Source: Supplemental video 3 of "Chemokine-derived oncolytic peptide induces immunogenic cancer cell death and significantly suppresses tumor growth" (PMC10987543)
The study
CKS1 is a 24-amino-acid peptide derived from a CXC chemokine, first described as anti-angiogenic. It is positively charged and predicted to form an amphipathic helix. The authors add it to cultured cancer and non-cancerous cells and test whether and how it affects them.

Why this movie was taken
To follow the peptide itself after it is added to cells; it repeats in a second cell line an experiment done in 4T1 mouse mammary carcinoma cells. Here, live CT26 mouse colon carcinoma cells are treated with 100 µM CKS1 tagged with the green dye FITC at its N-terminus. Green is the tagged peptide; no separate marker for membrane, nucleus or cell death is described. Single panel, confocal microscope, one frame every 30 s, 79 frames. The clock at top left (min:s) gives time after peptide addition, 00:00 to 39:00. Scale bar 50 µm. There is no untreated control in this movie.

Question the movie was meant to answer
Where is the tagged peptide relative to the cells over time, and does cell appearance change?

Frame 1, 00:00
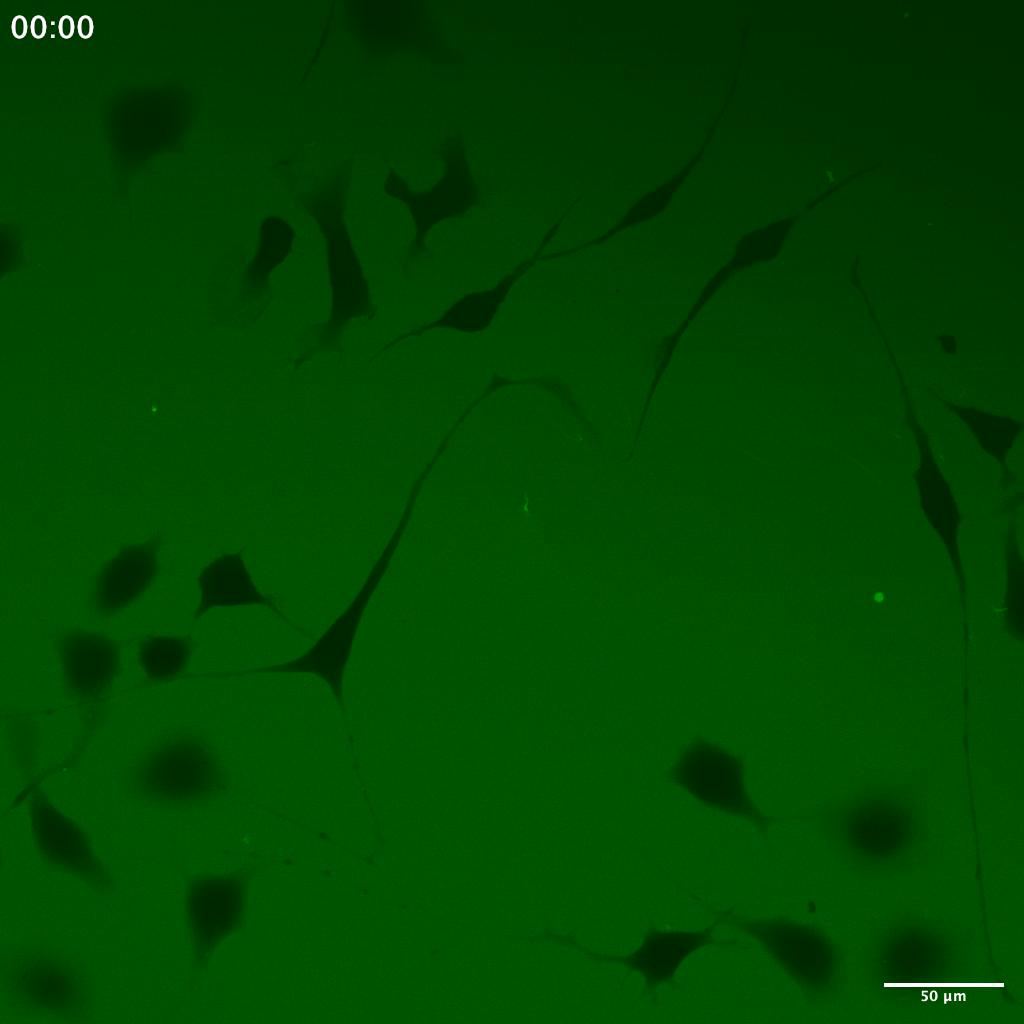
CT26 colon carcinoma cells are sitting in a bath of FITC-CKS1 and, at this first time point, keep it out: the medium carries the peptide signal, while every cell body stays dark against it. The barrier responsible is the plasma membrane, whose lipid bilayer normally blocks a charged 24-residue peptide and holds the ion gradients and cell volume that living cells depend on. The movie asks whether CKS1 respects that barrier. Cationic amphipathic helices are known from other work to bind negatively charged membrane surfaces, and some then insert and permeabilise the bilayer; others enter by endocytosis. Uptake would probably appear as puncta if endocytic, whereas a breached membrane should let peptide flood the whole cytoplasm.

For now the cell bodies look intact and adherent. Several are spindle-shaped or multipolar, with tapering processes reaching 100 µm or more, which implies a working cytoskeleton and attachment to the substrate. The finest processes in the lower left are already beaded, so beading alone need not be a response to the peptide. Other cells are compact, with blurred edges probably because their bodies lie partly outside the focal plane, so roundness alone does not mean injury. No cell shows a clear peptide-enriched rim, although bright medium could hide thin surface binding. The few bright specks lie mostly between cells and may be peptide aggregates or peptide stuck to debris.

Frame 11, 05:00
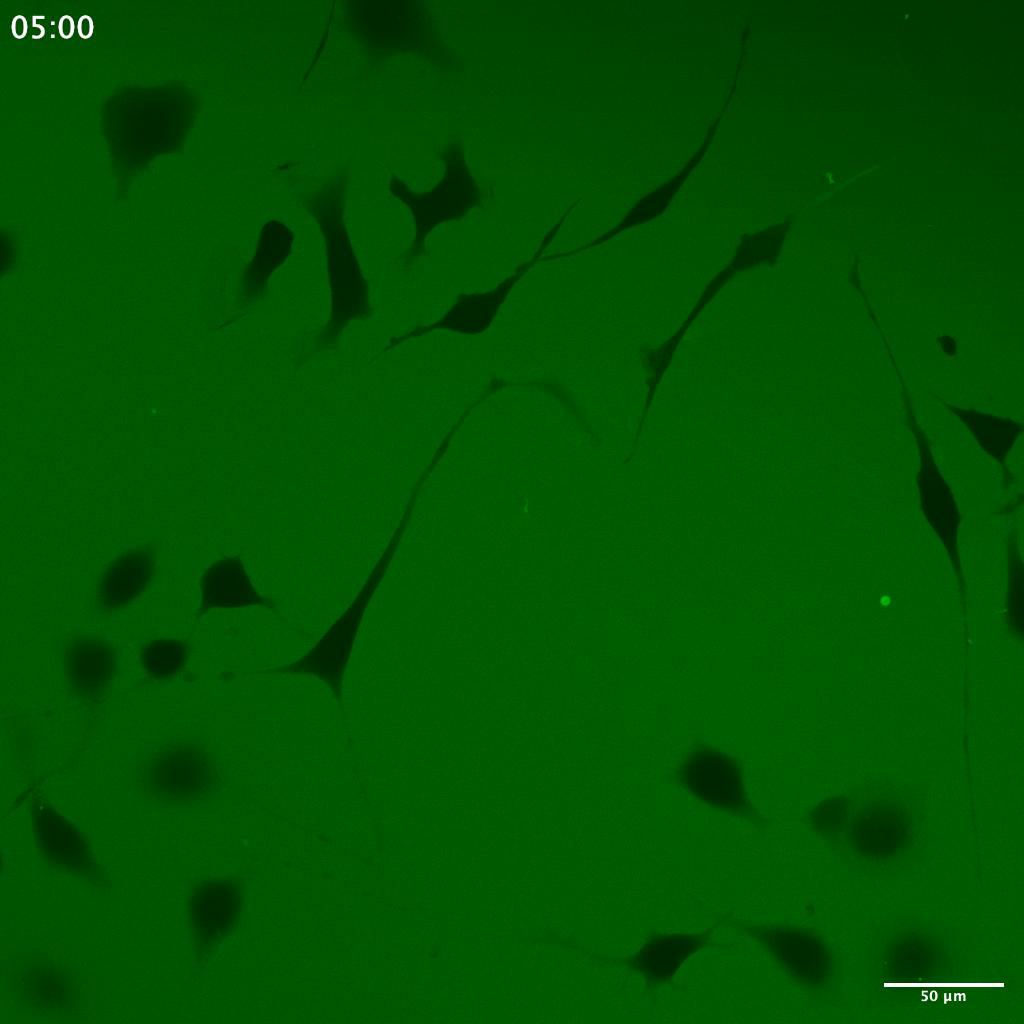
CT26 cells begin to lose their barrier in their thinnest parts, while nearly every cell body still excludes CKS1. The upper-right spindle cell's outer process becomes beaded by about 04:00 and brighter than the medium by 04:30–05:00; its soma turns slightly less dark and more angular. The right-hand spindle's long lower process loses its dark contrast from the tip inward, over its outer 50–60 µm between 04:00 and 05:00, although its soma stays dark. A thin process has much surface and little volume, so a local membrane breach should fill it first, and signal above bath level suggests binding to membrane or internal components. The lack of puncta gives no support for endocytosis, but collapse with peptide stuck to the outside remains possible.

The large tripolar cell's side process also breaks into larger beads, probably from local swelling or cytoskeletal failure. From 04:30 a smooth, peptide-excluding lobe swells at the margin of a rounded lower-right cell, within that cell's own faint outer edge, so it is probably a bleb. The medium brightens until about 03:00 and then dips slightly, so cell darkness must be judged against neighbours.

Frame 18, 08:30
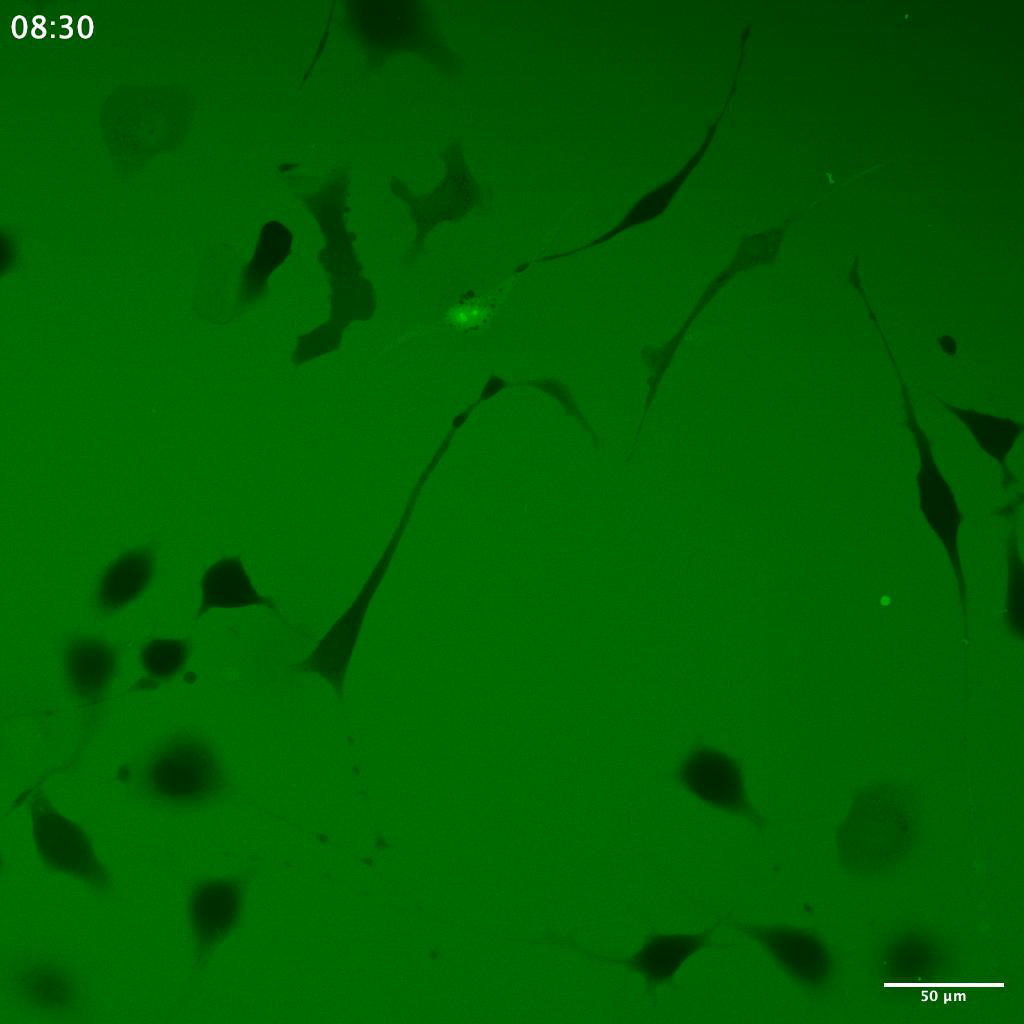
Plasma membranes are now failing cell by cell, letting CKS1 into whole cell bodies. Three go almost together. The upper-right spindle soma and the rounded lower-right cell, whose bleb merges back into the body, pale from about 05:00 to 06:30 and then stall roughly halfway to bath level. The small spindle cell near the upper centre starts slightly later, at 05:30, but reaches bath level by 06:30 and exceeds it by 07:00, with intense patches in its central body. Diffuse filling before accumulation argues for permeabilisation rather than endocytosis; the later excess implies binding, probably to nucleic acids. The stalled cells may have a smaller or briefly resealed leak.

The multipolar cell also stalls part-filled, the large upper-left cell nearly equilibrates, and the tripolar cell has just begun to pale by 08:30. The elongated cell blebs and extends a peptide-excluding lobe by 08:00, then pales within 30 s, so its deformation precedes the leak; melittin, another lytic peptide, also makes cancer cells swell and bleb (PMC6797111).

The right-hand spindle's long process is filled almost to its base by about 06:00, in about 2 min, yet its soma stays dark. Free diffusion should have crossed that gap within a minute, so the process was probably sealed off from the soma.

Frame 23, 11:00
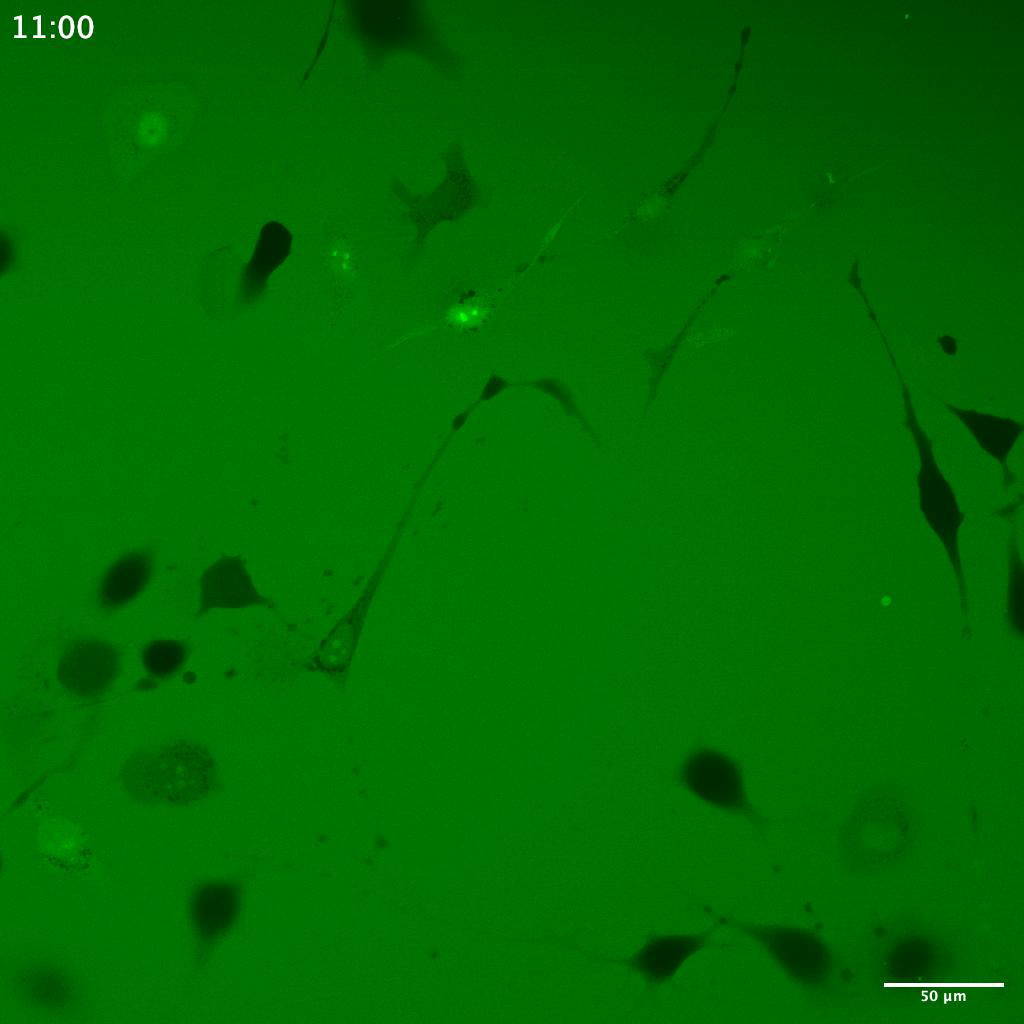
Inside breached CT26 cells, CKS1 is now collecting in what look like nuclei, as the wave of membrane failure spreads. In the flat upper-left cell, a central disc about 12 µm across rises above bath level from about 09:00, apart from a small dark dot inside it. The elongated and tripolar cells develop a few discrete bright spots while the surrounding body is still darker than the medium. These are probably nucleoli: a peptide this small can pass nuclear pores, and cationic peptides often bind RNA. That favours nucleic acids as the binding site, though no nuclear marker confirms it and the upper-left disc shows no such spots.

The lower-left rounded cell shows the order of failure: a peptide-excluding bleb inflates from 08:30 to 10:00, then bleb and body pale together by 10:30, and the body turns granular. Swelling before rupture suggests small ions and water leak first. The lower-left spindle goes from dark to filled in about 2 min and the spindle just above the upper-centre cell in about 1 min. The upper-right spindle soma, stalled until about 09:00, now fills too, whereas the multipolar cell stays partly filled, perhaps through a smaller leak. Dark beads on failed cells' processes may be sealed-off compartments. Several cells, including the right-hand spindle, still exclude peptide.

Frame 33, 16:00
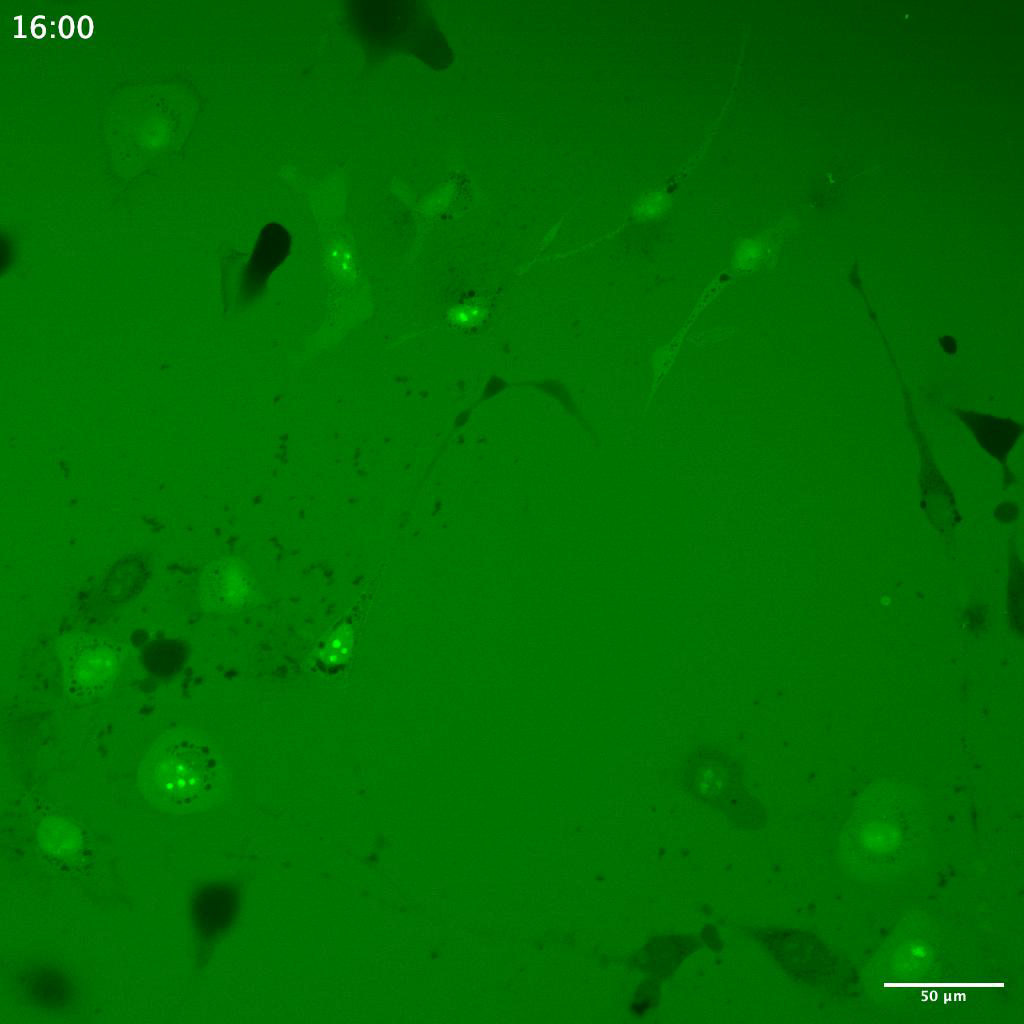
CT26 cells keep losing their membrane barrier, and CKS1 entering them binds most strongly at sites that look increasingly like nucleoli. The lower-left rounded cell and the tripolar cell now each show several sharp spots within a brighter disc, the arrangement expected of nucleoli in a nucleus. Cytoplasm also rises above bath level in several failed cells, so peptide must be retained by binding, probably to RNA, proteins or internal membranes. Small perinuclear bodies still exclude it, perhaps lipid droplets or sealed vesicles.

Deformation again precedes leakage: the cell in the lower-right half sprouts dark blebs by 13:30, pales by 14:30–15:00 and shows nuclear spots by 16:00. Other membranes leak slowly. The right-hand spindle pales steadily from about 11:30 and is still just below bath level at 16:00, and two cells at the lower edge are only part-filled after 3–4 min. The multipolar cell's stalled leak is complete by about 14:00–14:30, except around its perinuclear granules. Filling over 1 min in some cells and 5 min in others suggests breaches of different size or number. A small cell in the left cluster is now blebbing while mostly dark. Peptide-excluding fragments multiply around that cluster, possibly shed vesicles or broken processes. A few cells still exclude CKS1.

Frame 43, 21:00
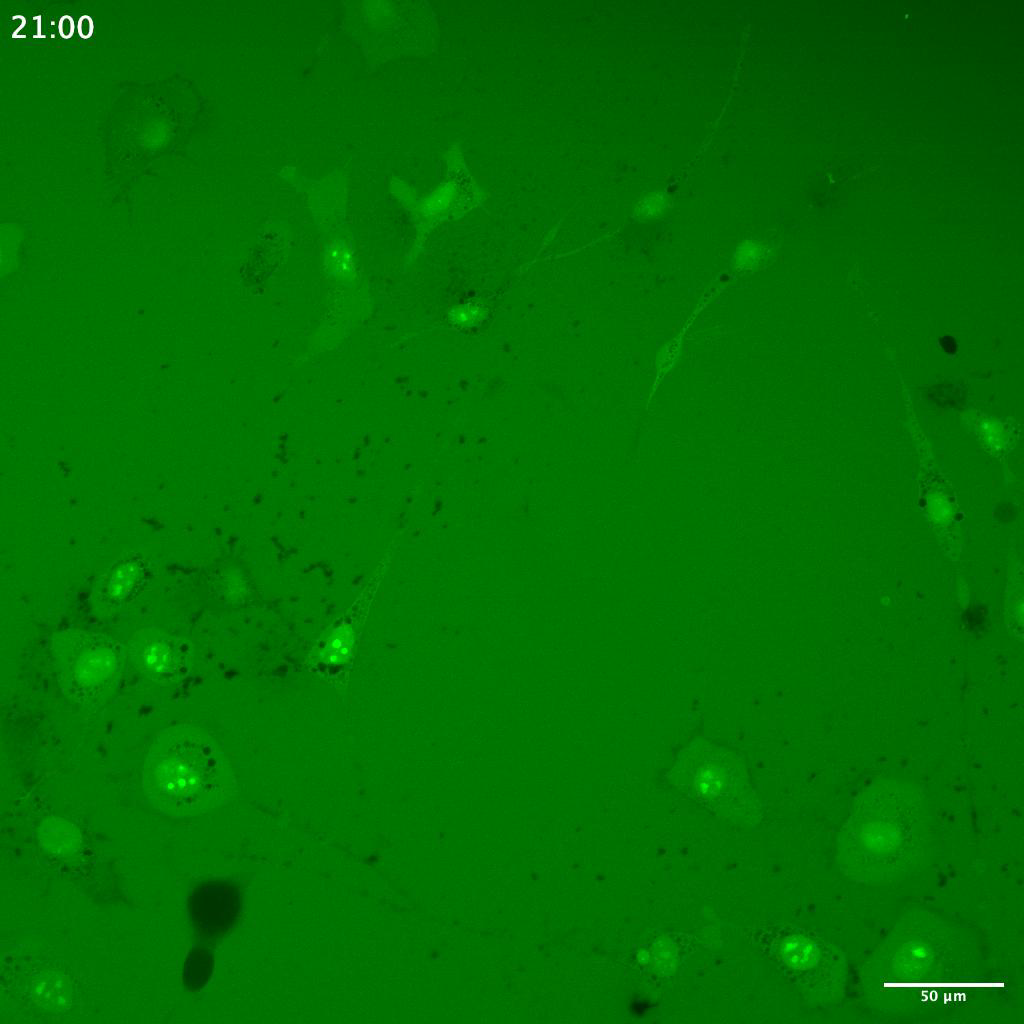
CKS1 has now breached almost every CT26 cell in view, and most late failures follow the earlier order of deformation, leak, then nuclear loading. The blebbing cell in the left cluster pales by 17:00 and shows nucleolus-like spots by 18:30. The cell at the top edge, the triangular cell at right and the lower-right pair also fill. The club-shaped cell excludes peptide until 18:30 but departs from that order: its body widens and pales together by 19:00, blebs appear by 19:30, and at 21:00 its body matches the medium apart from dark granules. One lower-left cell still excludes peptide, but a large bleb has formed from it since 18:30.

The dark swellings at the far end of the tripolar cell's long process fade slowly and are nearly filled by 21:00, about 10 min after its soma was breached, supporting the idea of sealed compartments that fail later.

Cells that failed early are already emptying. In the flat upper-left cell and one in the left cluster, cytoplasmic signal falls from above bath level to about a tenth below it between 18:00 and 20:30. Their nuclei stay brighter than the surrounding cytoplasm but have lost more than half of their peak excess. Soluble contents may be draining out with bound peptide, although thinning could contribute.

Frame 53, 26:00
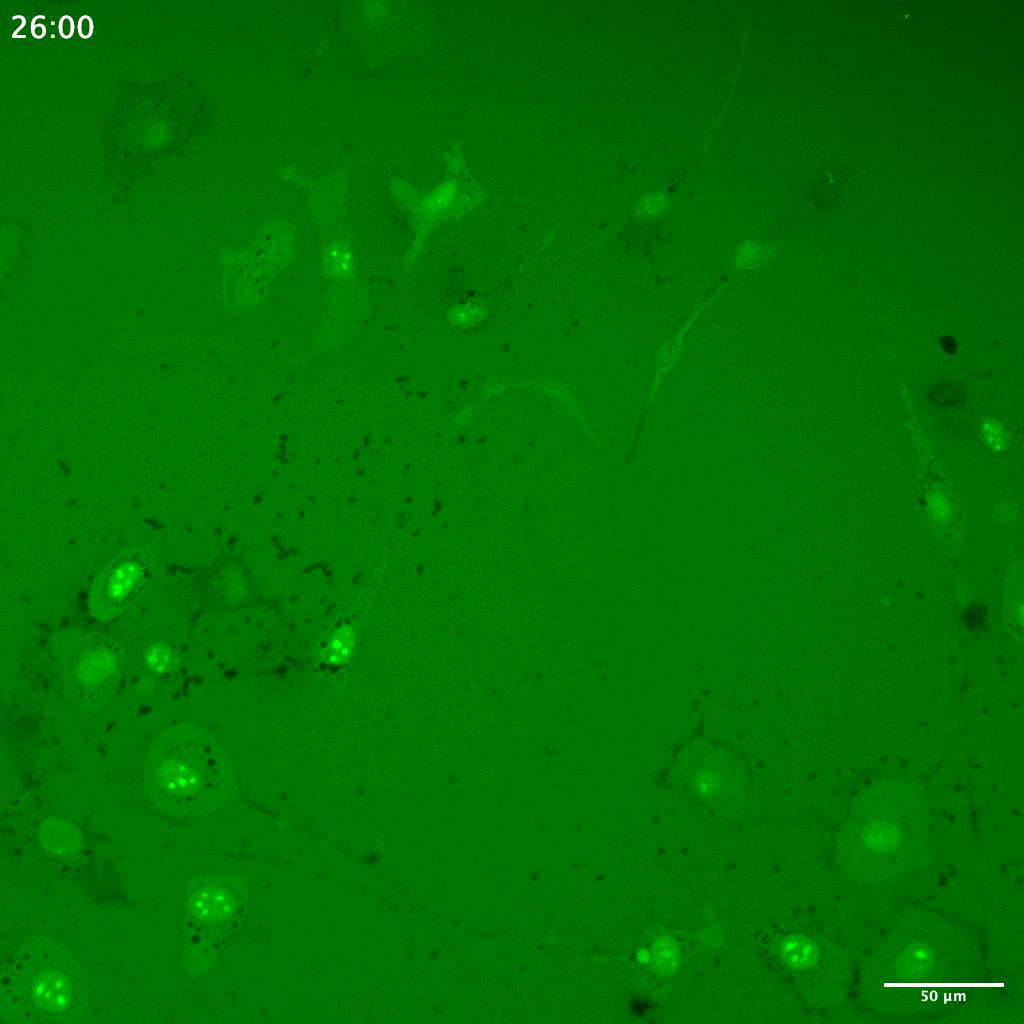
The last CT26 cell still excluding CKS1 has now failed, so no clearly intact cell remains in view. This lower-left cell, with its large bleb, holds its barrier to about 21:30, begins to pale with its bleb by 22:00 and loses most of its dark contrast by 22:30. Nucleolus-like spots are already visible while its body is still darker than the medium, so these sites capture peptide before the cytoplasm equilibrates. By 26:00 they are intense and the cytoplasm exceeds bath level, again fitting direct entry followed by binding. A compact body about 7 µm across near the right-hand spindle still excludes peptide, but it is too small to be a typical cell and may be a sealed fragment.

The club-shaped cell's granular body rises slowly above the medium, although small bodies inside still exclude peptide and no nucleus shows. The curved far end of the tripolar cell's process also rises above bath level from 22:00. It contains no nucleus, so cytoplasm or membranes alone can retain peptide.

Cytoplasmic signal falls in several breached cells, including the right-hand spindle, the bleb-bearing cell of the lower-right half and the triangular cell at right, whose nuclear spots persist. With no drift and fragments equally sharp, this fits leakage of soluble contents better than focus change.

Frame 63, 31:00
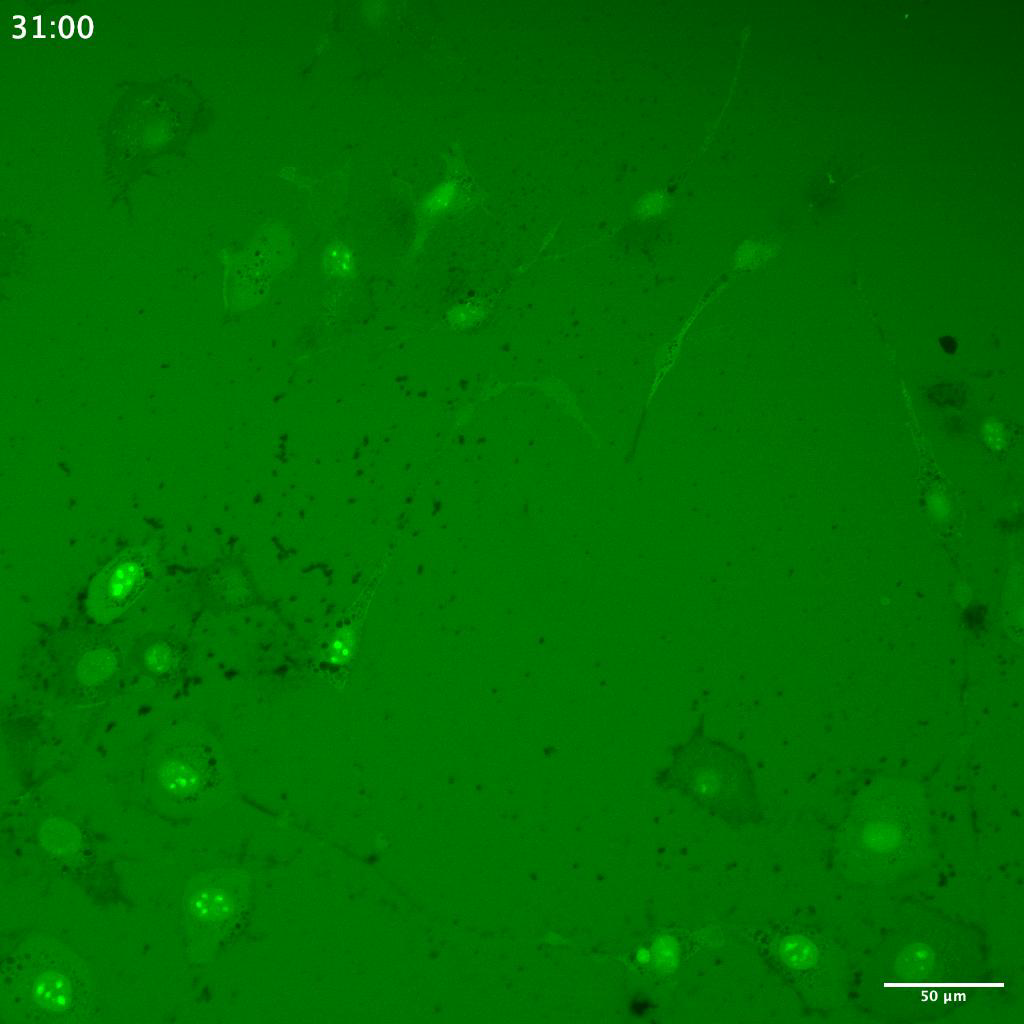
The breached CT26 cells are emptying: cytoplasm that had retained CKS1 loses it, while nuclei lose theirs more slowly. The change is again cell by cell. In the left cluster, the cell with a broad, smooth nucleus drops from above to below bath level between 26:30 and 27:30. The cell in the lower-right half darkens from about 28:00 and ends clearly below bath level with a sharp outline. The lobes of the elongated cell fade from about 27:00 and those of the multipolar cell from about 30:00. Sudden loss suggests a second, larger rupture that releases proteins or RNA with their bound peptide, leaving a peptide-poor residue. Stationary fragments stay equally sharp, so focus drift is a weak explanation, though cell collapse could contribute.

Nuclear loss is uneven. The typical nucleus still holds about 70% of its peak excess over the medium at 31:00, but that of the lower-right-half cell keeps only about a quarter and the oval cell's nearly all. Photobleaching may contribute, but alone it should not differ so much between cells in one field; loss of binding material is also likely. The oval cell in the left cluster and the large lower-right cell still retain cytoplasmic peptide. No cell regains exclusion, arguing against membrane repair.

